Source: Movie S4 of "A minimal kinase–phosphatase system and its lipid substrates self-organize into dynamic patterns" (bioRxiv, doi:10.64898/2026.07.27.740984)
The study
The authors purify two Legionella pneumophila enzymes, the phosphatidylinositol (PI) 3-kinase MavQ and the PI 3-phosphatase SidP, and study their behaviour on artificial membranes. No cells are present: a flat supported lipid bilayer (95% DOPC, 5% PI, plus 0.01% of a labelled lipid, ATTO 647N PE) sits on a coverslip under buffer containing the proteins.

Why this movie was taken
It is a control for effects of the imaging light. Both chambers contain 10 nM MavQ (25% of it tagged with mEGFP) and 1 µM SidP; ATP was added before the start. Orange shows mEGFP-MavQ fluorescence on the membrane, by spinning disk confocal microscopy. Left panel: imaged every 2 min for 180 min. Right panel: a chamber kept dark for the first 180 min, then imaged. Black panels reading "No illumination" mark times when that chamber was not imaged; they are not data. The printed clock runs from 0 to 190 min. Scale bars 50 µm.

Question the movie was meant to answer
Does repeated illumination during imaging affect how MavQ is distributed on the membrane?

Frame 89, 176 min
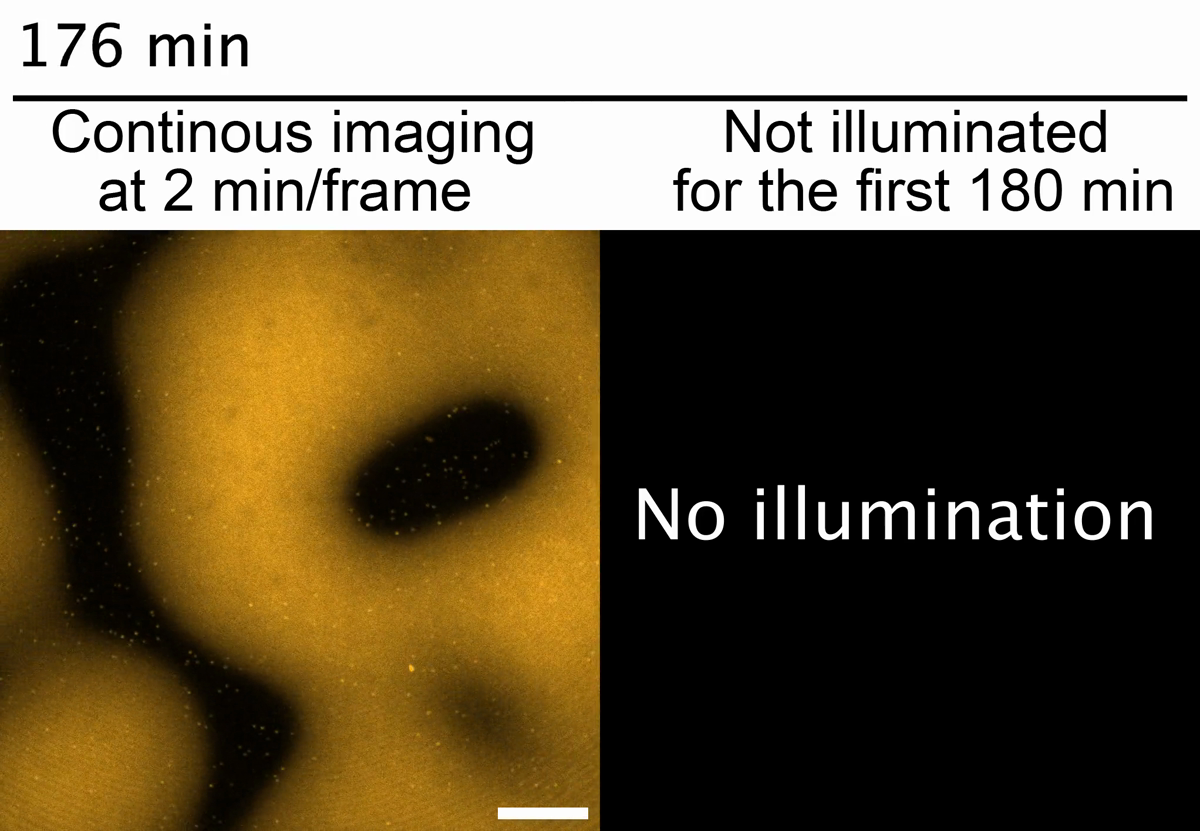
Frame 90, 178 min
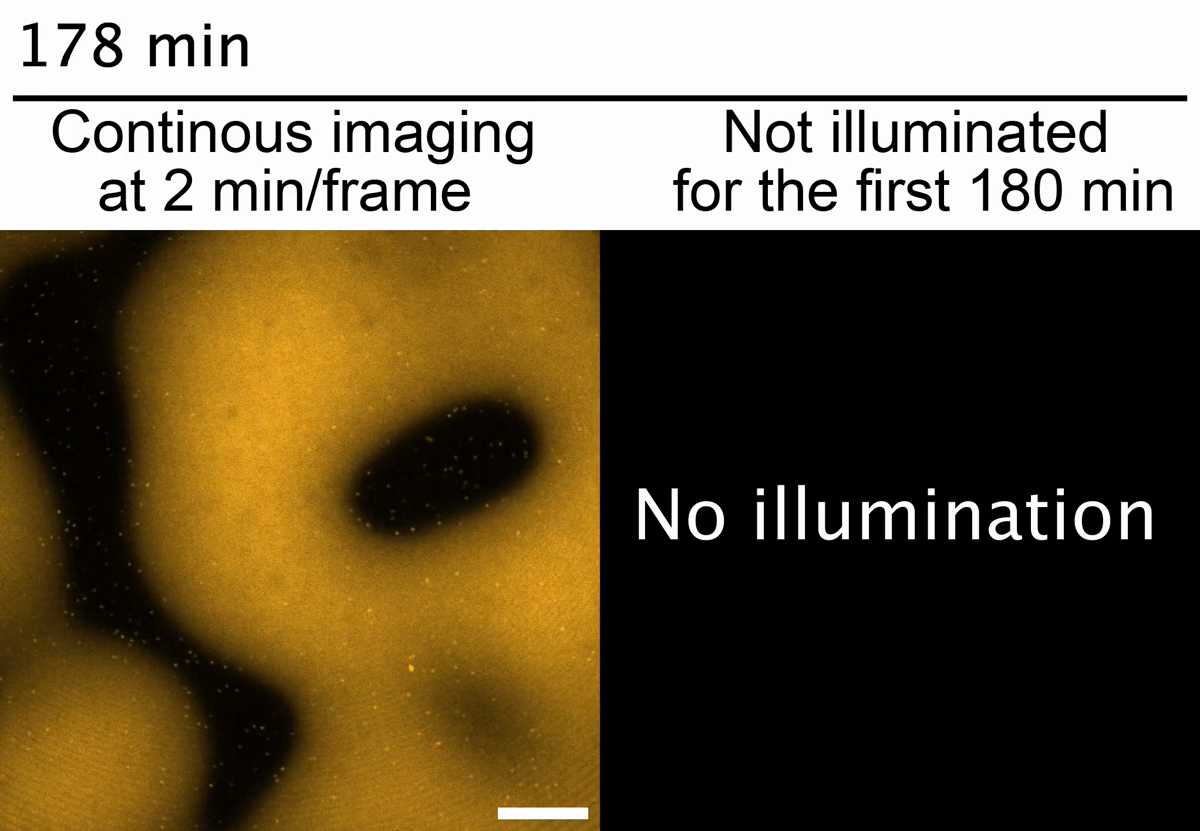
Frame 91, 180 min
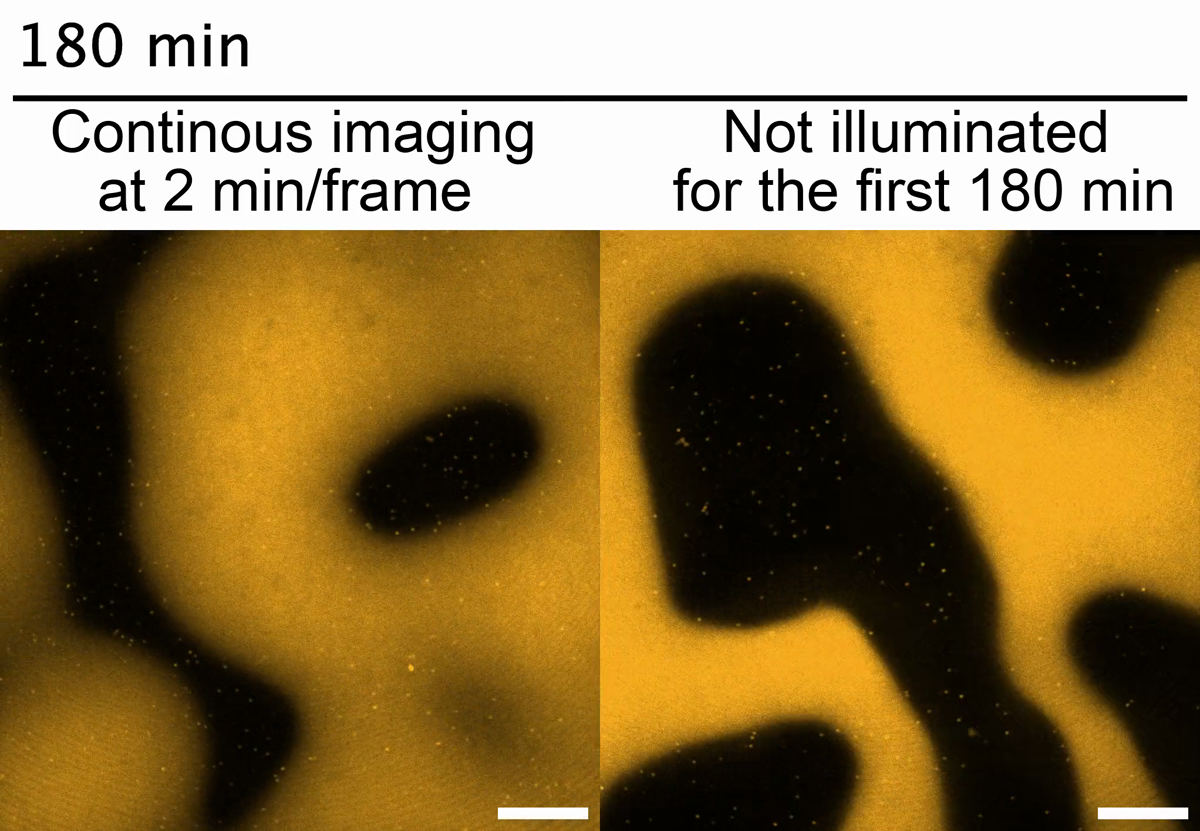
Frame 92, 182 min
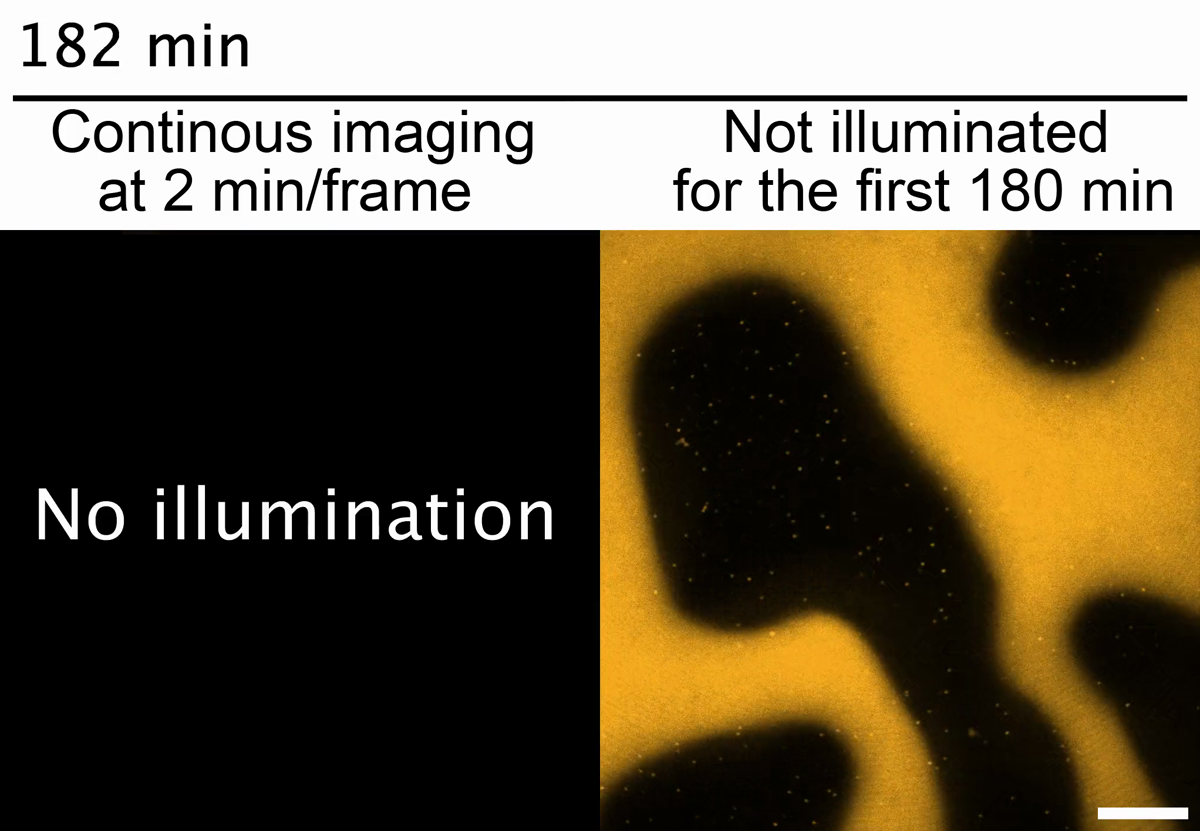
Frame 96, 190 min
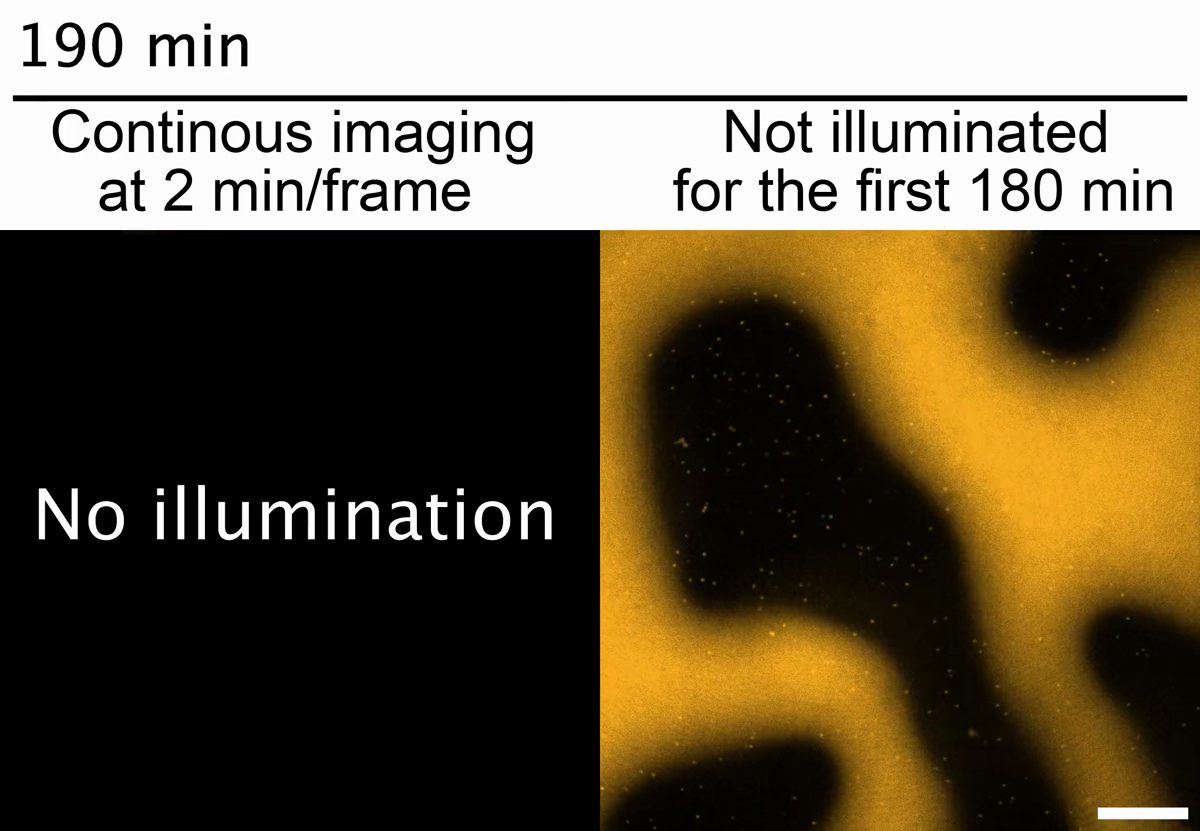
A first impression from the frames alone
Dark-kept MavQ domains have sharp edges at first exposure, then soften within 10 min. MavQ borders are crisp at 180 min. By 190 min MavQ skirts spread into the gaps and the zone just inside the old edges dims, while total signal stays nearly flat and puncta remain crisp. A chamber undisturbed for 3 h would have to reach this fast phase by coincidence just as imaging began. A light effect on MavQ, SidP or lipids is possible, as are warming or stage handling at the chamber change. This bears directly on the control's purpose: the coarse pattern does not need light, but the sharpness of the boundary may be sensitive to it.

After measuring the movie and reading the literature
Sharp protein edges blur while imaging starts
In one chamber kept dark for three hours, the borders of the MavQ protein patches were sharp in the first picture and about twice as wide ten minutes later, but its illuminated partner also blurred quickly late in the run, so light, handling and age cannot be told apart.

MavQ, a lipid kinase, and SidP, the opposing phosphatase, organise themselves into MavQ-rich domains and MavQ-poor gaps. This movie tests whether imaging light shapes them: one chamber is imaged for 180 min, one kept dark until then.

The tests that would settle the cause cannot be run here. There is 1 dark chamber, no sham move, no dose series and no first image at another age in the movies opened. Methods give no light dose or account of the chamber change.

What is seen is firm. In that 1 chamber the border widens from 10.2 to 23.2 um in ten minutes, or 8.7 to 19.0 um by a second measure, in 8 of 8 edge orientations. Puncta keep their width and place, so focus and drift do not explain it; the gaps brighten, so bleaching does not either. MavQ leaves the inner rim first, then a skirt appears outside. Total signal dips 7% and partly recovers. It is not a plain blur: the profile's outer foot keeps its slope while the upper flank flattens. The first frame's domain cores are near the display ceiling.

The link to light is not shown. The illuminated chamber (1 of 1) stayed sharp through 52 images by 102 min, then softened fast at about 154-168 min and partly sharpened again. In other movies 6 of 13 clean panels widen at least 1.5-fold with age under regular imaging, while 4 of 13, including S3 at the same nominal composition, hardly change through 91 images. Thus imaging alone need not soften edges, and edges can soften without a first exposure.

Two results pull the other way. The dark chamber's two-fold change is faster than the left chamber's maximum of 1.64 and than all 13 clean panels. Its start lies about 0-3 min before the first image on plausible resting widths, though up to 8 min on another growth law. But those panels were selected, and some excluded wave panels widened sharply.

I therefore put a late redistribution with age first (40%), a disturbance at the chamber change second (30%) and light on an aged chamber third (25%). These odds and any mechanism are inference. SidP's need for Cys554 gives light a possible route; TCEP and Trolox in the buffer argue against it.

Fig. S2F prints the 180 and 190 min frames without comment; the text claims only that similar patterns emerge. That stands for the coarse pattern. It does not cover border sharpness. Among papers opened, only the source preprint shows this. What is new is a measured caution about the control, not a light effect.

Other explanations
1. Disturbance at the chamber change: stage move, re-focus, convection, small temperature step (about 30%). For: timing near the first image. Against: no handling is documented; the Fluorescence microscopy section states neither the chamber change nor temperature; left event had no chamber change.

2. Light acting on MavQ, SidP or lipids (about 25%). For: timing; unrecorded live-view light is possible; SidP needs Cys554 for activity and related phosphatases are oxidation-sensitive (abstract only); MavQ covers the membrane without SidP. Against: 52 images by 102 min left the left chamber sharp (1 of 1), and 4 of 13 clean panels stay within x1.2 through 91 images, so dose alone does not do it; buffer has 5 mM TCEP and 1 mM Trolox; the rim loses MavQ before the gaps gain it. A light effect needing an aged chamber remains open.

3. Focus, drift, bleaching or display clipping as the whole cause (about 5%). Against: puncta width and place stable, gaps brighten, change seen below the clipped range.

4. Ordinary front motion is part of the best explanation: it fits the uneven rim loss and the big width swings in travelling-wave panels, but here all 8 orientations soften.

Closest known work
PMC13483921, the source preprint, is the nearest and the only paper opened (abstract-length text; full text in passages through the supplement PDF). Same: the system, the movie and the printed 180/190 min frames. Left as new: the measurement that the dark chamber's edge widens about two-fold in 10 min, that the left chamber has its own fast softening, and that the control's claim does not cover edge sharpness. Not opened, seen as abstracts only: PMC8155659 (MinD with raised membrane affinity, gradients on flat membranes), PMC6117030 (Min geometry), PMC9854873 (oxidative inactivation of PTEN and TCPTP); related ideas, none describes this softening in its abstract. Absence from print is limited to seven searches.

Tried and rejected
Rejected by measurement: defocus, drift and uniform bleaching; clipping as sole cause (level 30 itself did not change); one-directional flow (8 of 8 orientations soften, unevenly at first); cumulative dose alone. Centre-to-edge tiles show no centre-only effect, which does not exclude light.

Withdrawn or narrowed after re-check: '0 of 455 windows' used overlapping windows from 13 panels chosen for clean edges, so it is not a test of rarity; excluded S6 panels widen by 9-28 um in 10 min at some time, where faint or uneven coverage makes widths less reliable. The claim that onset is at the first image depends on the growth law and resting width. The earlier first choice, a handling disturbance, is now second because the left chamber softened without one.

Left-chamber w10-60 and profile widths after 168 min are unreliable as gaps close; the gradient measure was used there.

